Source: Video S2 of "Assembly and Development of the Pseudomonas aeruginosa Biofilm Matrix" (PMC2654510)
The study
The authors grow biofilms of the bacterium Pseudomonas aeruginosa in flow chambers and stain them with fluorescent lectins that bind the exopolysaccharide Psl, a component of the extracellular matrix, to see where Psl lies on cells and in the biofilm at different stages of development.

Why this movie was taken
It is part of the description of microcolonies in older biofilms. It shows a 2-day-old biofilm of the wild-type strain PAO1, filmed live by confocal microscopy. Green is the Psl matrix (lectin stain, HHA-FITC according to the text); red is the bacteria, labelled with the membrane stain FM4-64. There is one merged panel, with images taken every 10 s; the file has 5 frames, so about 40 s in all. No clock or scale bar is visible in the frames supplied, and the height of the imaged plane above the surface is not stated in the caption.

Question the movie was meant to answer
How are the bacteria and the Psl matrix arranged within a microcolony, and does either change position from frame to frame, and where?

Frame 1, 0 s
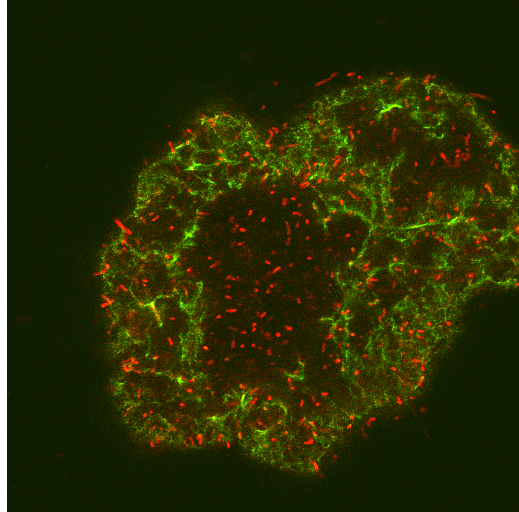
A two-day *Pseudomonas aeruginosa* microcolony is a community of rod-shaped cells held in polymers the cells secrete themselves. One of these is Psl, a mannose-rich polysaccharide that, in other work, binds cells to surfaces and to one another. The lectin reports Psl and FM4-64 reports bacterial membranes, so this optical section separates scaffold from inhabitants. Repeated imaging will test which cells are held in place and which are free to move.

The colony is already divided into compartments. Psl forms a thick, lobed peripheral shell, a mesh of fine strands with stouter cables meeting at branch points, and bacteria lie within it and along its outer edge. The shell surrounds a large core nearly empty of Psl signal, where rods and dots, probably cells seen side-on and end-on, sit well apart. A neighbouring lobe holds a second, smaller Psl-poor space. Poor lectin penetration could exaggerate these voids, but well-stained strands along the inner rim make real local scarcity of Psl more likely.

In mature biofilms, such cavities can hold swimming cells before seeding dispersal, and cell lysis and matrix loss can help open them. The core may be at that stage, but one frame cannot show whether its cells are swimming, drifting or tethered.

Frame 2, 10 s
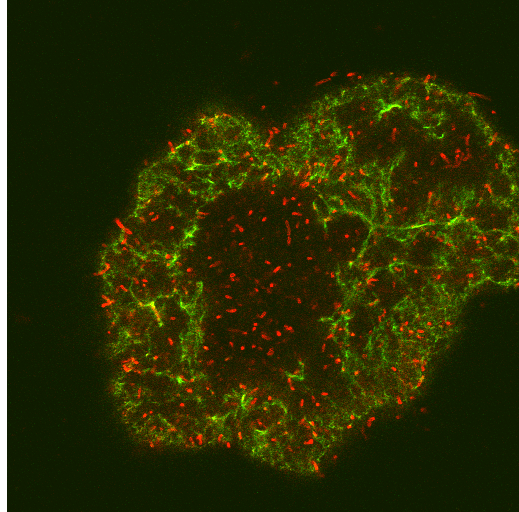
Most core bacteria are restrained but not rigidly fixed. Over 10 s, more than three quarters of the bright profiles in the Psl-poor core stay within about a third of a cell length of where they were, while a minority shift, turn or change apparent length. In the upper core one rod takes a new angle, and in the middle a small group rearranges and a faint cell sharpens lower down, probably by tilting or moving into the optical section. The longest rod, which had a gap at 0 s, now reads as nearly continuous. The cells of the neighbouring Psl-poor space behave differently: they hold position like shell cells, apart from one faint rod that brightens slightly at the base of their cluster.

Swimming *P. aeruginosa* cover tens of micrometres per second [PMC13188907], and even a non-swimming rod loose in water would diffuse a few micrometres in 10 s. Most core cells are therefore probably tethered or caged by material the lectin does not show, perhaps extracellular DNA or sparse polymer. That weakens the idea of a core full of swimmers, though fast cells could be missed at this interval.

The Psl strands, branch points and nearly all shell bacteria keep their positions, so the microcolony itself is not drifting, and the shell behaves as a stable scaffold.

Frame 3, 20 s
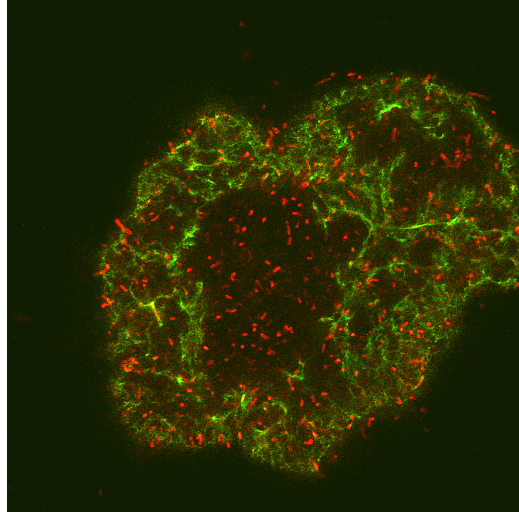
The core bacteria stay confined rather than travel. Most rods and dots in the Psl-poor core, including the clusters in its lower half, can be matched one-to-one with those at 10 s and hold both place and heading. After 20 s, free diffusion should have scrambled this pattern, so restraint by unlabelled material, or by Psl too sparse to detect, becomes more likely.

A minority still move. Mid-core, a dot now reads as a short rod and a faint rod appears beside it, while a dim rod lower down disappears, probably through tilting or passing through the section. In a small Psl-poor pocket that opens beside the core, one cell also shifts by a fraction of its length. The longest rod shows its gap again, as at 0 s. It is therefore probably two end-to-end cells whose junction moves in and out of the section, since 10 s is a tiny part of a division cycle.

The Psl shell remains in place, with no measurable movement of its strands. Two small FM4-64-positive bodies appear or brighten in the surrounding medium, perhaps passing cells or cells moving into the section, but nothing links them to release from the core. Other outside bodies, such as one in the notch between the lobes, have stayed put from the start.

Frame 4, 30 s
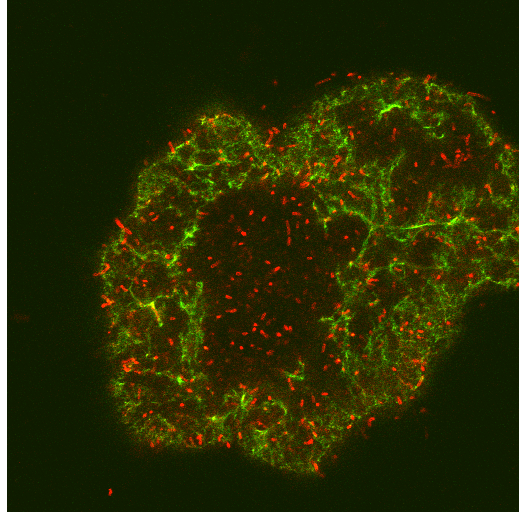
The core cells jiggle in place, with some reversing and others taking new poses. Most still match their places at 20 s, but more of the core signal changes now than in either earlier interval, chiefly in its upper half. There a bright dot shifts by about half a cell length, with a faint body trailing beside it. Slightly lower, one rod gives way to a small ring and a separate dot. Mid-core, the dot that had read as a short rod is a dot again, and the faint rod beside it is lost from view. That reversal fits a tethered cell tilting through the section, but the core as a whole is not returning to its earlier arrangement: it resembles the first frames less, not more. Loose cages that let cells wander slightly would fit both behaviours.

The longest rod keeps its gap, favouring two end-to-end cells over a momentary focus change. The cells of the neighbouring Psl-poor space keep their positions.

The Psl shell stays put, so the core cells move inside a static frame. Outside, one of the bodies that appeared at 20 s vanishes. The other, below the colony, has brightened and lies about a cell length from its former place, if it is the same body. That is far slower than swimming, so it may be tethered or drifting in near-still medium; no exit from the core is seen.

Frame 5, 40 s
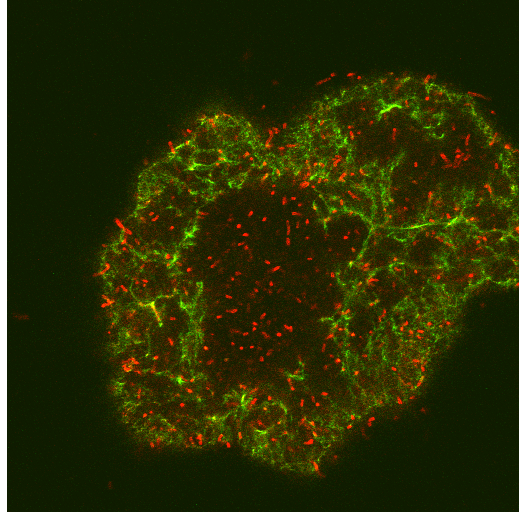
Core cells are still held in place while pivoting: more than nine in ten bright profiles in the Psl-poor core sit within a fraction of a cell length of where they were at 30 s. The changes are again local. High in the core, the faint body beside the shifted dot is replaced by a bright dot, and another bright dot appears close by. Near the core's lower edge a bright dot appears where almost nothing showed before. Some poses also return: the dim rod in the lower core that was lost at 20 s is back in the same place. Tethered cells tilting through the section, or cells drifting slightly in depth, would explain this better than swimming.

The Psl shell and its branch points show no rearrangement. In the neighbouring Psl-poor space the cells keep their positions, although the faint rod at the base of their cluster has slowly brightened. Over 40 s, mobility is therefore confined almost entirely to the large core and the small pocket beside it, and no cell visibly escapes. Scarcity of Psl alone does not make cells mobile, since the neighbouring cells have little around them yet stay still; perhaps they are attached to one another.

Outside, the body below the colony dims but shifts less than a cell length. Another to one side and one in the notch between the lobes have stayed throughout, so some outside cells are probably held by unlabelled material.

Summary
A *P. aeruginosa* microcolony is a community of cells held together by secreted polymers. Psl, which binds cells to each other and to surfaces in other work, is concentrated here in a thick peripheral shell of mesh, cables and branch points. The shell surrounds a large core and a smaller neighbouring space, both Psl-poor but occupied by bacteria. This layout was present at 0 s and persisted to 40 s.

From 0 to 10 s, a minority of core cells turned, shifted or changed apparent length. At 20 s, most still matched their earlier positions. The largest change came between 20 and 30 s, mainly in the upper core, where some cells reversed and others took new poses. At 40 s several bright profiles appeared and one lost rod returned. Typical shifts were about a tenth of a cell length and hardly larger over 40 s than over 10 s, although the overall pattern slowly diverged. This fits cells pivoting on tethers or in loose cages, with small movements through the section. Shell cells, Psl strands and the cells of the neighbouring space stayed essentially fixed. No cell was seen leaving the core.

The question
Partly answered. Arrangement in this section is clear in every frame: Psl and many bacteria form the shell, while the core holds separate bacteria with almost no detectable Psl. Psl and shell bacteria keep their positions across all five frames. Position and pose change among a minority of bacteria in the large core, and slightly in a small pocket beside it, in every interval and usually by less than a cell length. The neighbouring Psl-poor space shows only a faint rod that slowly brightens. One plane cannot give the three-dimensional arrangement. Sampling every 10 s cannot separate tethered jiggling from movement in depth, or exclude fast swimmers. In the study's companion movie, captioned as swimming cells in a microcolony centre, the centre likewise changes from frame to frame inside a stable wall, and more so than here, though strain and stain differ. Dispersal was not seen.

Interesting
1. Core cells remain separated yet confined, so unlabelled material may hold them, perhaps extracellular DNA or Pel. Confinement is fairly certain for most cells; its cause is a guess. In soft agar, *P. aeruginosa* also pauses and reorients while its body stays confined [PMC13188907], so active cells in a tight mesh are an alternative. Staining DNA and Pel, then adding DNase while tracking cells at video rate, would test it. A flagellar mutant would show whether the jiggling is active.

2. Two Psl-poor spaces differ: core cells jiggle, but those in the neighbouring lobe stay as still as shell cells. The difference is fairly certain; its cause is not. The neighbouring cells touch one another and may be bound together, or that space may be younger or rest on matrix just out of plane. Z-stacks and longer tracking of several microcolonies would tell.

3. One branched Psl strand in the shell, on the side away from the neighbouring lobe, carries strong overlapping FM4-64 signal in every frame, while other bright strands carry less. It may hold membrane vesicles or cell remnants. Confidence is low, because FM4-64 signal rises with Psl brightness generally, so bleed-through or an embedded cell remains possible. Single-stain controls and super-resolution or electron microscopy would help.

4. Some FM4-64-positive bodies outside the shell linger nearly in place, notably one to the side and one in the notch between the lobes throughout. They may be cells held by invisible polymer or attached to a surface. Confidence is moderate that they linger, low on the cause. Z-stacks, changed flow and additional matrix stains would distinguish these.

